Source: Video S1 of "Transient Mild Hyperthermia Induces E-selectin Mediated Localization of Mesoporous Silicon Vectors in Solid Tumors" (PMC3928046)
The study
The authors grow human breast cancer tumors (SUM159 or MCF-7) in the mammary fat pad of athymic nude mice and use intravital microscopy to test how mild heating of the tumor (about 42°C for 20 min, near-infrared laser plus gold nanorods) affects blood flow and the behaviour of injected drug-carrier particles.

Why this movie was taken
It is the representative example of the imaging method, following particles in tumor vessels of a live, anaesthetised mouse after intravenous injection. Green: 70 kDa FITC-dextran, injected to label the inside of the vessels. Red: fluorescently labelled mesoporous silicon vectors (MSVs), discs of 1000×400 nm, 5×10^8 injected after the dextran. Single panel, confocal, optical slice about 7.1 µm. The caption does not say which tumor line is shown or whether it was heated. The printed clock runs from 0.4 to 15.9 min over 30 frames, although the caption mentions monitoring for 60 min; what its zero refers to is not stated. Scale bar 50 µm.

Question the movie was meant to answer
Can individual particles be followed in tumor vessels after injection, and where are they and how does their number change over time?

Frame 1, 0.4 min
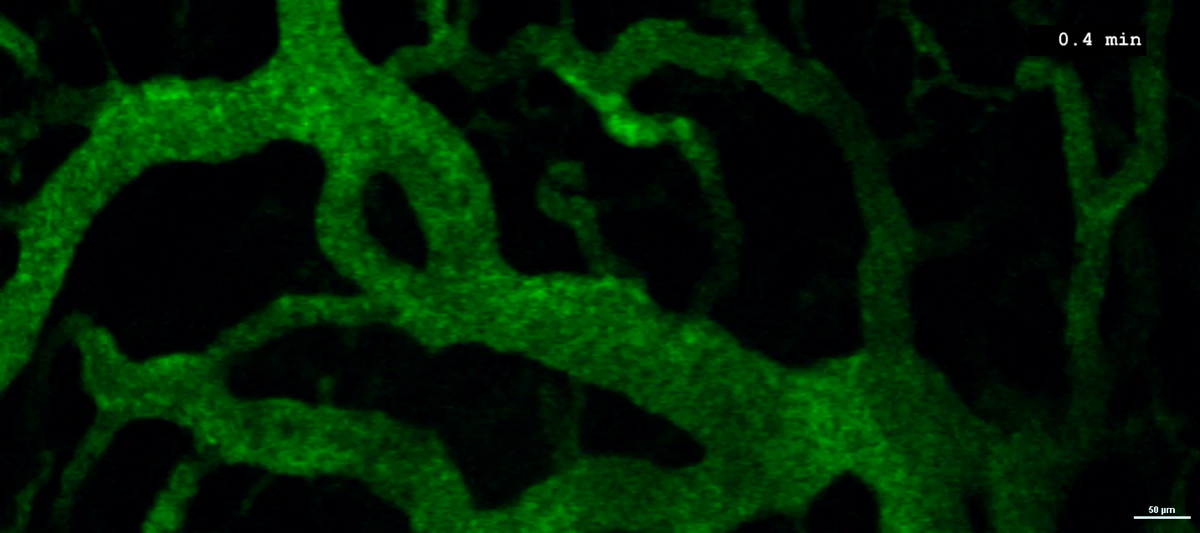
The tumor's blood vessels are open and filled with tracer, and no MSVs can be made out in them yet. FITC-dextran is dissolved in the plasma, so it outlines each lumen. The fine mottling inside the wide vessels is probably blood cells, which exclude the dye, plus detector noise.

The network looks typical of tumor vasculature. Trunks roughly 70-100 µm across join at broad junctions, one splits around a small island of tissue, and thin, tortuous branches feed or drain them. Such layouts usually give slow, uneven flow, but a single frame shows neither speed nor direction. Branches that fade or seem to end may simply leave the 7 µm optical slice.

The tissue between vessels is nearly dark, so the walls are holding most of the 70 kDa dextran for now. Tumor endothelium is often leaky, so later haze there would suggest extravasation.

The experiment adds micrometre-sized discs to this blood. In other work, discs of this kind drift toward vessel walls and adhere, while liver and spleen phagocytes clear those still circulating. Freely flowing discs should appear only briefly, and adherent ones should stay put. The absence of MSVs fits a moment before their injection or arrival, giving a baseline for counting.

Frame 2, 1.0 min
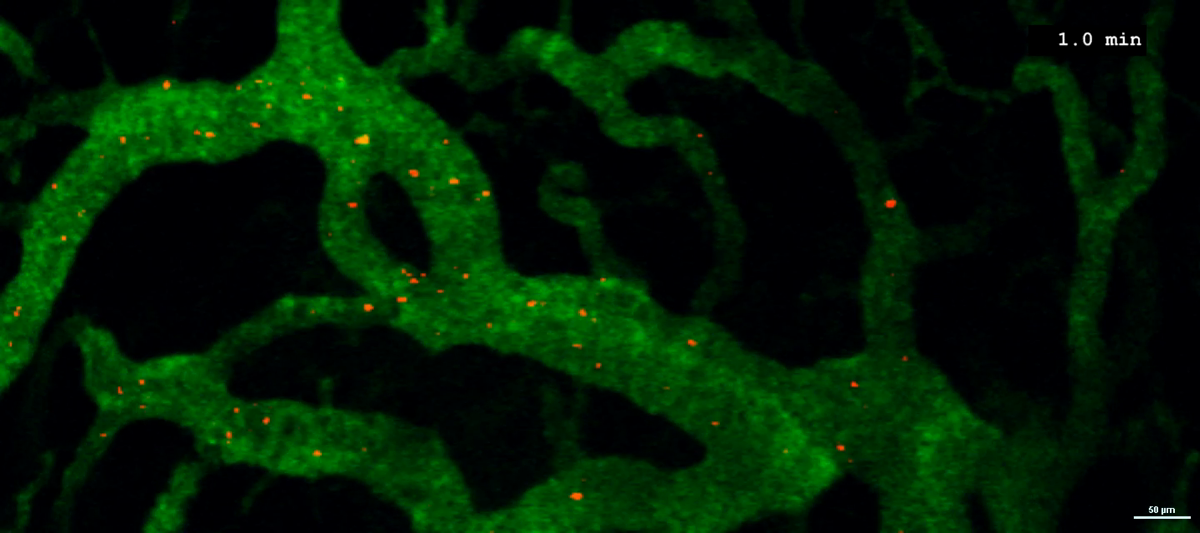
The MSVs have now reached the tumor. Within about 0.6 min, several dozen appear through the trunks and a few in thinner branches, so blood is delivering them to most of this network, probably soon after injection. Nearly all lie within dextran-filled lumens, both mid-stream and near walls, with a small group where the divided trunk rejoins. Slower or disturbed flow could gather discs there, but one frame cannot separate adherent discs from passing ones. Many spots look several micrometres wide, larger than one disc; blur, motion during scanning or small clumps could explain this.

The plasma pattern has also shifted: a bright segment in one tortuous branch has evened out, and brighter and dimmer streams lie side by side at the large junction. Blood with different red-cell content, entering from separate branches and mixing poorly, would probably produce this. The tissue between vessels stays dark, so there is no visible dextran leak yet.

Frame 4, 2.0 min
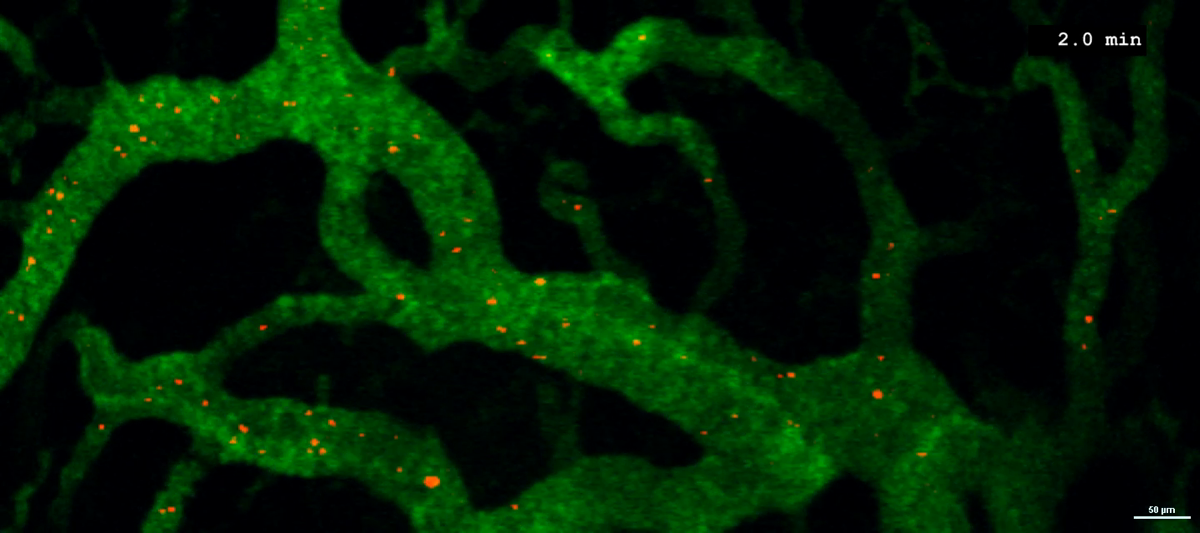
Most MSVs are still circulating rather than sticking. Between 1.0 and 2.0 min their numbers stay at several dozen or rise modestly, but their positions are almost entirely replaced, as expected if flow swaps one set of discs for another. The group where the divided trunk rejoins has largely dispersed, so most of it was probably passing through. One spot near its earlier place could be an adherent disc or a chance replacement.

Delivery is uneven in time: the lower-left vessel carried several discs, was almost empty half a minute later, and now holds many, although its dextran-filled lumen remained visible. Incomplete mixing or fluctuating flow could explain this. Discs also enter the hooked side branch, showing that it is perfused.

Dextran brightens again in the tortuous upper branch, so its earlier evening-out was temporary; probably its red-cell content fluctuates. The surrounding tissue remains dark, with no visible leak.

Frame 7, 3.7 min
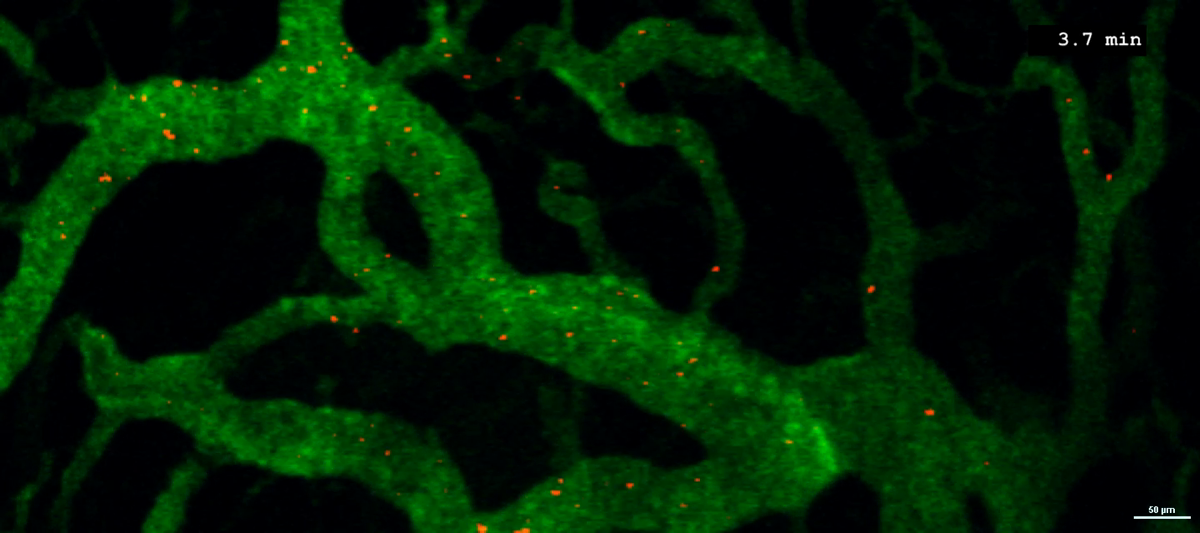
The MSVs are still circulating, with little sign yet of stable adhesion. Several dozen remain in view, about as many as at 2.0 min, but almost none keeps its place from one time point to the next. One faint disc in the hooked branch may have paused for about half a minute before disappearing. Delivery stays uneven: the lower-left vessel lost most of its discs by 2.6 min and still carries few, though its lumen remains filled with dextran.

At the large junction, a dextran-rich line sharpens between the brighter and dimmer streams. Red cells in flowing blood leave a plasma layer along vessel walls; where two vessels converge, these layers can merge into such a line. This probably marks a confluence with poor mixing. A similar rim persists along one wall of the tortuous branch while the rest dims.

A few MSVs appear over dark tissue, perhaps in thin vessels barely within the slice; the absence of dextran haze gives no support for leakage.

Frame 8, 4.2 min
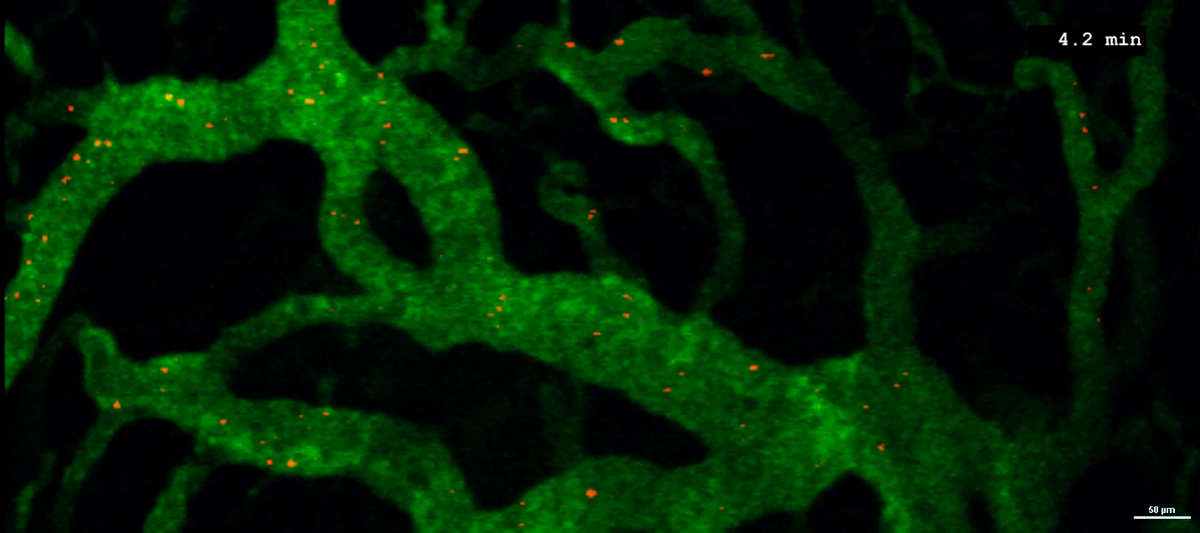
Blood from the joining vessels now meets along a different boundary. The sharp dextran-rich line seen at 3.7 min has given way to a broader, patchy band, and the centre of the confluence, on the dim side of that line since 1.0 min, has brightened by about half. Over the last minute the arching upper vessel has also lost about half its dextran signal. One explanation is that inflow or red-cell content changed in some feeding branches, displacing the boundary and breaking up a merged plasma layer; the layer could also have tilted relative to the thin optical slice. Several MSVs now lie on the dimmer side too, so discs are present in both streams.

Several dozen MSVs remain in view, and almost none keeps its place over this half minute, so circulation still outweighs stable adhesion. The lower-left vessel carries more discs again, so its earlier loss was temporary and not lasting blockage. Discs also appear in the hooked branch and at the bend of the tortuous one, but whether they are lingering needs later frames. The tissue shows no dextran haze.

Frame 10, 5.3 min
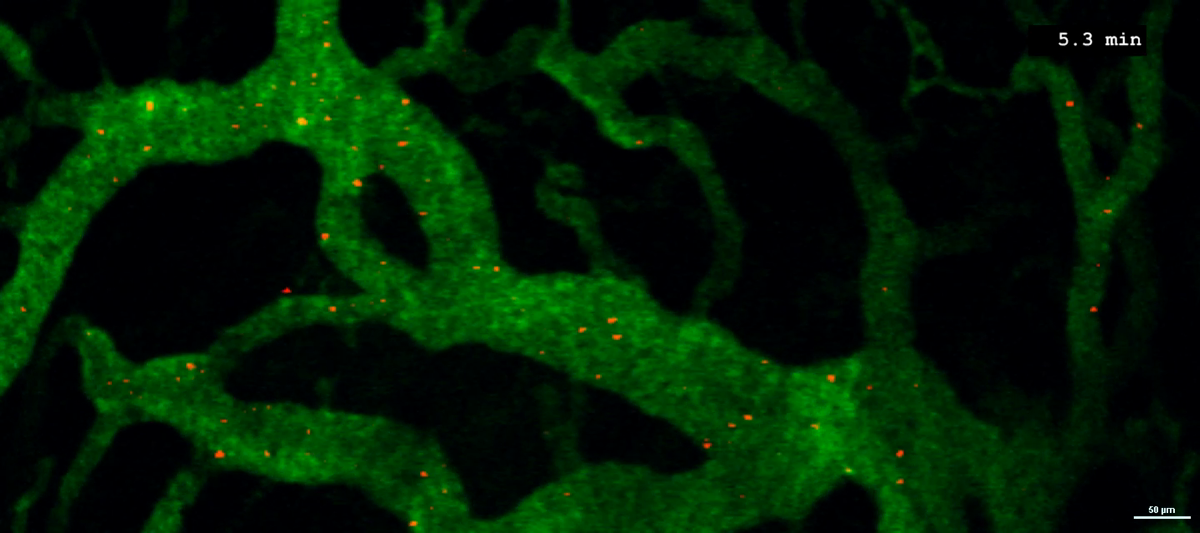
One MSV has probably now come to rest, the clearest arrest so far, while the rest keep circulating. It appears by 4.7 min beside the thin branch that runs from the rejoined trunk toward the lower-left vessel, and still sits there at 5.3 min while its neighbours have been replaced. It lies just outside the dextran-filled lumen, so it may be stuck to a wall that curves out of the optical slice or lodged in a barely perfused capillary. With no dextran haze around it, escape into tissue is only a guess.

The discs in the hooked branch and at the tortuous branch's bend have left, so they were not lingering for long. Discs thin out in the left limb of the upper trunk and in the tortuous branch, while a few larger ones enter the forked vessel on the far side. The total still looks like several dozen, so supply is shifting between branches, not clearly falling. The confluence keeps its contrasting streams, with a patchy dextran-rich zone between them.

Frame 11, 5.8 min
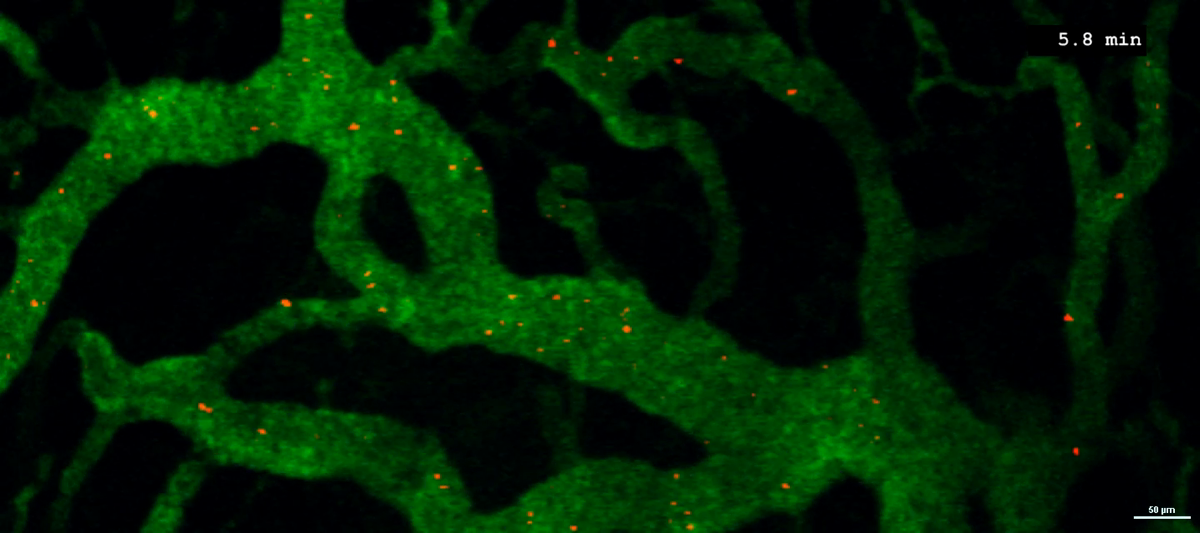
The MSVs are still circulating, and the arrest suggested at 5.3 min now looks doubtful. The spot beside the thin branch is about 10 µm away, at the lumen edge, while the vessels have barely moved. Either that disc crept along or detached, or another replaced it. A better candidate for adhesion sits at the tip of the tissue wedge between the long trunk and the vessel beneath it, where a spot persists in nearly the same place, though fainter. Flow is slow where streams split or join around such a tip, which could favour wall contact, but two frames do not prove attachment.

Discs have returned to the left limb of the upper trunk and the tortuous and arching branches, while the lower-left vessel has thinned out again. Several dozen remain in view, so this is uneven supply without clear loss. At the confluence, the dextran-rich band has shrunk to a patch near the lower wall, and the streams contrast less, probably because the inflows or their red-cell content changed. The tissue shows no dextran haze.

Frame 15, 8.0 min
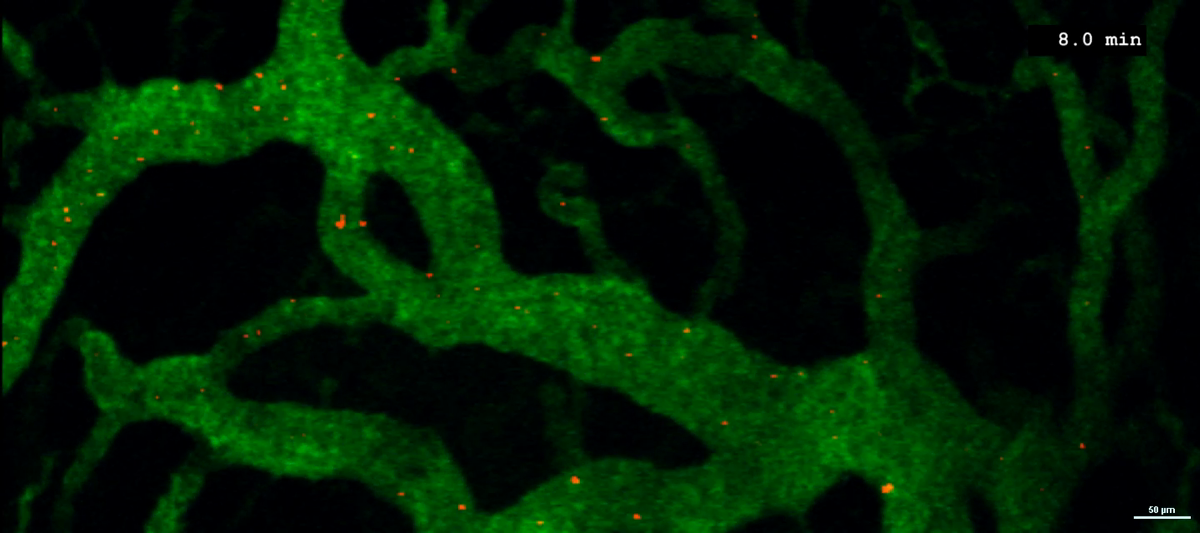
Narrow branches now hold the best candidates for arrested MSVs, while circulating ones begin to thin out. In the hooked branch a spot just below the loop, faint at 5.8 min, keeps its place for over two minutes and is probably attached or wedged where the lumen curves. Its changing brightness could reflect small depth shifts, so discs thought to have left this branch may partly have moved out of focus. In the inner limb of the forked vessel a spot also stays within about 5 µm from 6.9 min. The wedge-tip spot is gone by 6.9 min, and the one beside the thin branch comes and goes, which suggests brief contact or replacement.

Detected spots fall from about 70 to 55-65, hinting at clearance. A clump about 10 µm across is newly present in the narrower limb of the divided trunk; whether it stays is unknown.

In the lower-left vessel, a dextran-excluding body about 18 µm wide has become clear. It was barely evident before 4.2 min and hardly moves while discs pass through the vessel. Adherent leukocytes or a small clot could explain it; no marker tells. The tissue remains free of dextran haze.

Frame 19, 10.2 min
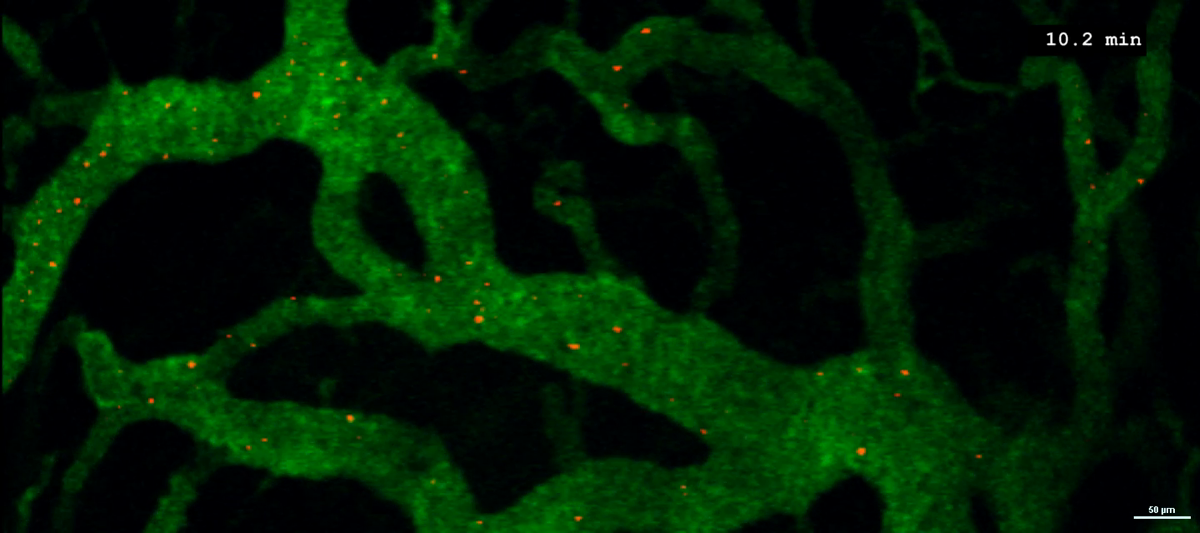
Several MSVs are now held in narrow branches while those in the trunks keep being replaced. The disc in the hooked side branch has kept its place for more than four minutes, shifting only about as much as the branch itself, so firm arrest is the best reading. In the forked vessel, the inner limb has had a spot at nearly the same site in every time point since 6.9 min, and another holds its place in the outer limb from 9.1 min. A spot on the upper wall of the thin branch, near its lower-left end, recurs from 8.5 min, though faint at 9.6 min. Wall contact may last longer in such branches, but slow or repeatedly passing discs are not excluded.

The clump in the divided trunk had gone by 8.5 min, so it probably washed through or broke up. Two MSVs over dark tissue at 8.5 min also vanish within about half a minute, favouring passage through barely visible vessels over escape. Detected spots number about 55-70, below the 70-85 of the first minutes but without further steady fall here. The dextran-excluding body stays in the lower-left vessel. No dextran haze appears.

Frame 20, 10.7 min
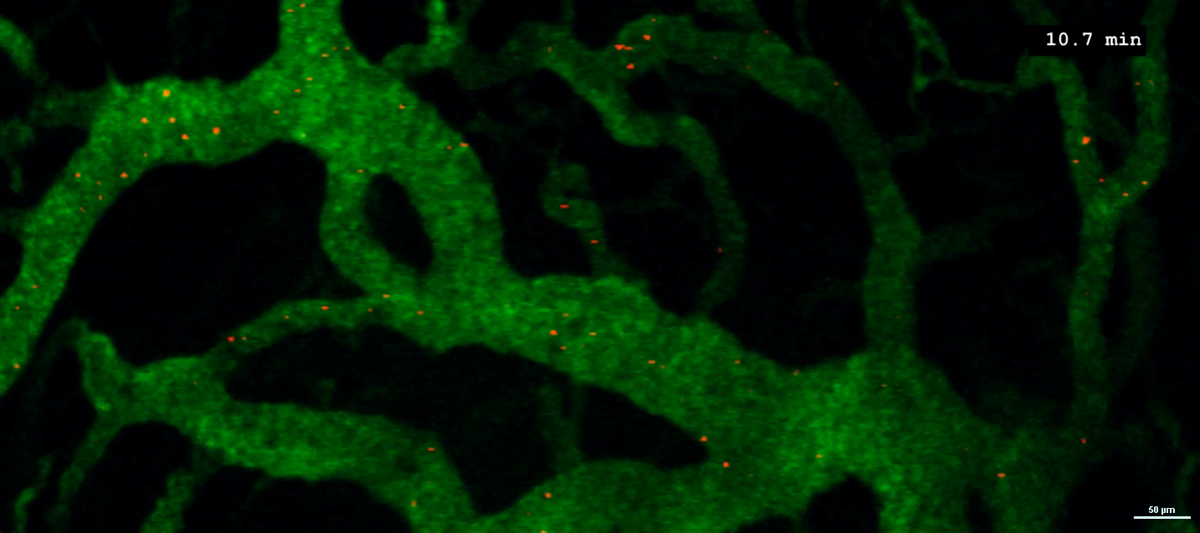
Circulating MSVs keep being exchanged, while the disc in the hooked side branch stays put, now for nearly five minutes. It moves only with its branch, which supports firm arrest. A second disc appears further down the same branch, so either the branch is still perfused despite the arrested disc or a disc already there has come into focus.

Both limbs of the forked vessel keep a spot in place: the inner one looks larger and brighter, and the outer one has stayed since 9.1 min. The thin branch toward the lower-left vessel again has a spot at its upper wall, and one sits at the tissue wedge tip in both frames. Because that tip lost its spot earlier, repeated brief contacts fit as well as lasting adhesion.

Elsewhere flow dominates. The group where the divided trunk rejoins has dispersed, the lower-left vessel has nearly emptied again, and several larger spots now occupy the left limb of the upper trunk. Nearly 60 discs are detected, fewer than the 70-85 of the first minutes, and there is no dextran haze.

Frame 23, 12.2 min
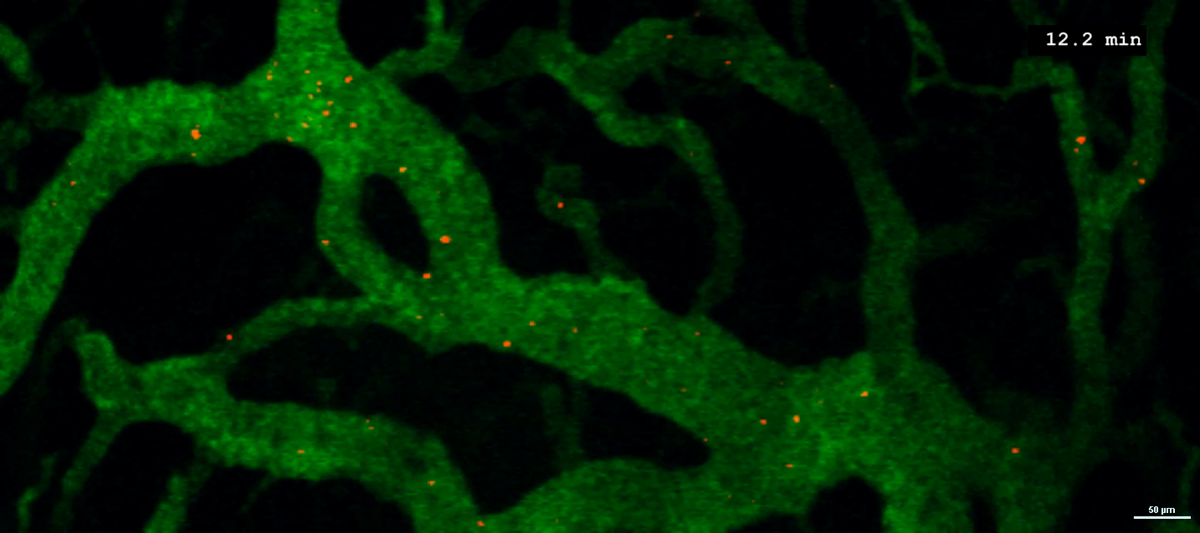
Narrow vessels now hold several MSVs firmly. The spot on the upper wall of the thin branch stays put throughout these 1.5 minutes. In the forked vessel, the outer limb's spot has kept its place for about three minutes and the inner limb's for more than five, within about 5 µm. The disc in the hooked branch remains, now for more than six minutes. Narrow vessels bring discs close to endothelium and may carry slower flow, so lasting contact there is plausible, though frames cannot distinguish adhesion from wedging.

In the trunks, circulation still dominates: several discs enter the lower-left vessel at 11.2 min and fewer remain by 11.7, while more than ten fill the upper junction at 12.2. The wedge tip loses its spot, then shows only a faint one, favouring brief contacts. The hooked branch's second disc did not stay.

Circulating MSVs are becoming fewer: about 45-55 spots are detected, against 70-85 in the first minutes. In other work phagocytes remove such particles from blood, but loss by any route would look the same here. The dextran-excluding body still sits in the lower-left vessel. Dextran shows no visible leak.

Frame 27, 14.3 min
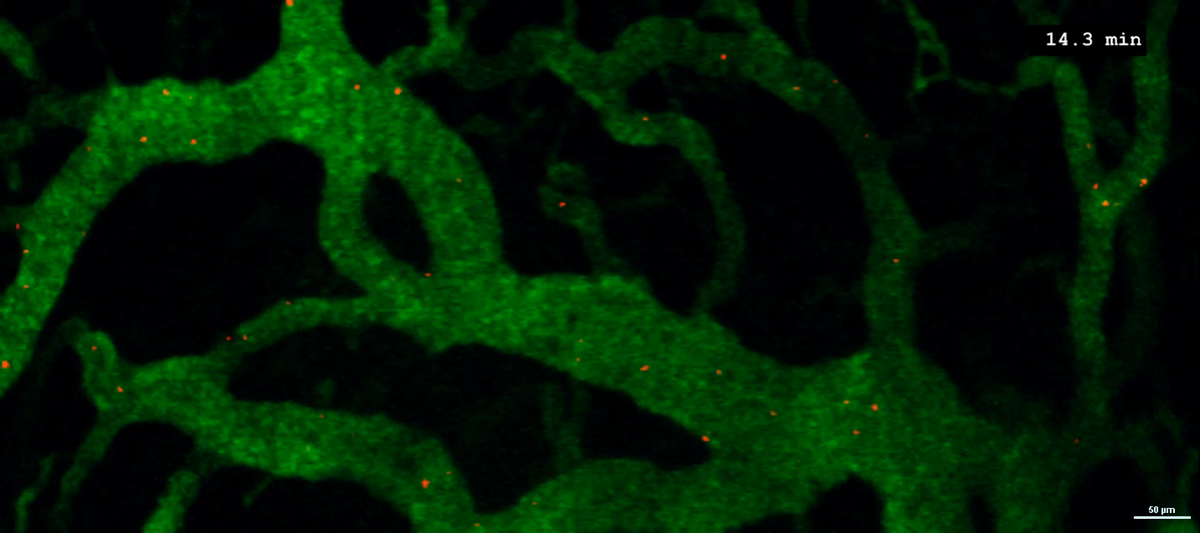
A small set of MSVs is building up on vessel walls while the circulating ones thin out. A disc at the tip of the tissue island, where the divided trunk rejoins, stays put throughout these two minutes. Another holds at the tissue tip where the lower-left vessel joins the vessel below the wedge. Retention is therefore not confined to narrow vessels; near-wall flow is probably slow at such tips, giving discs time to attach.

The thin branch holds a second disc on its upper wall from 12.7 min. The forked vessel keeps the disc in its outer limb, has a candidate near the fork, and keeps the inner limb's spot, now faint. The hooked-branch disc persists for over eight minutes, while its branch's dextran has dimmed by about a third since 11.7 min; poorer plasma supply or a slight focus shift could do this.

Flow still clears the trunks: the crowd at the upper junction disperses, and a clump about 20 µm long at its wall at 13.3 min is gone by 13.8. The wedge-tip spot comes and goes. Only about 35-50 discs are detected, roughly half the early number, without visible dextran leak.

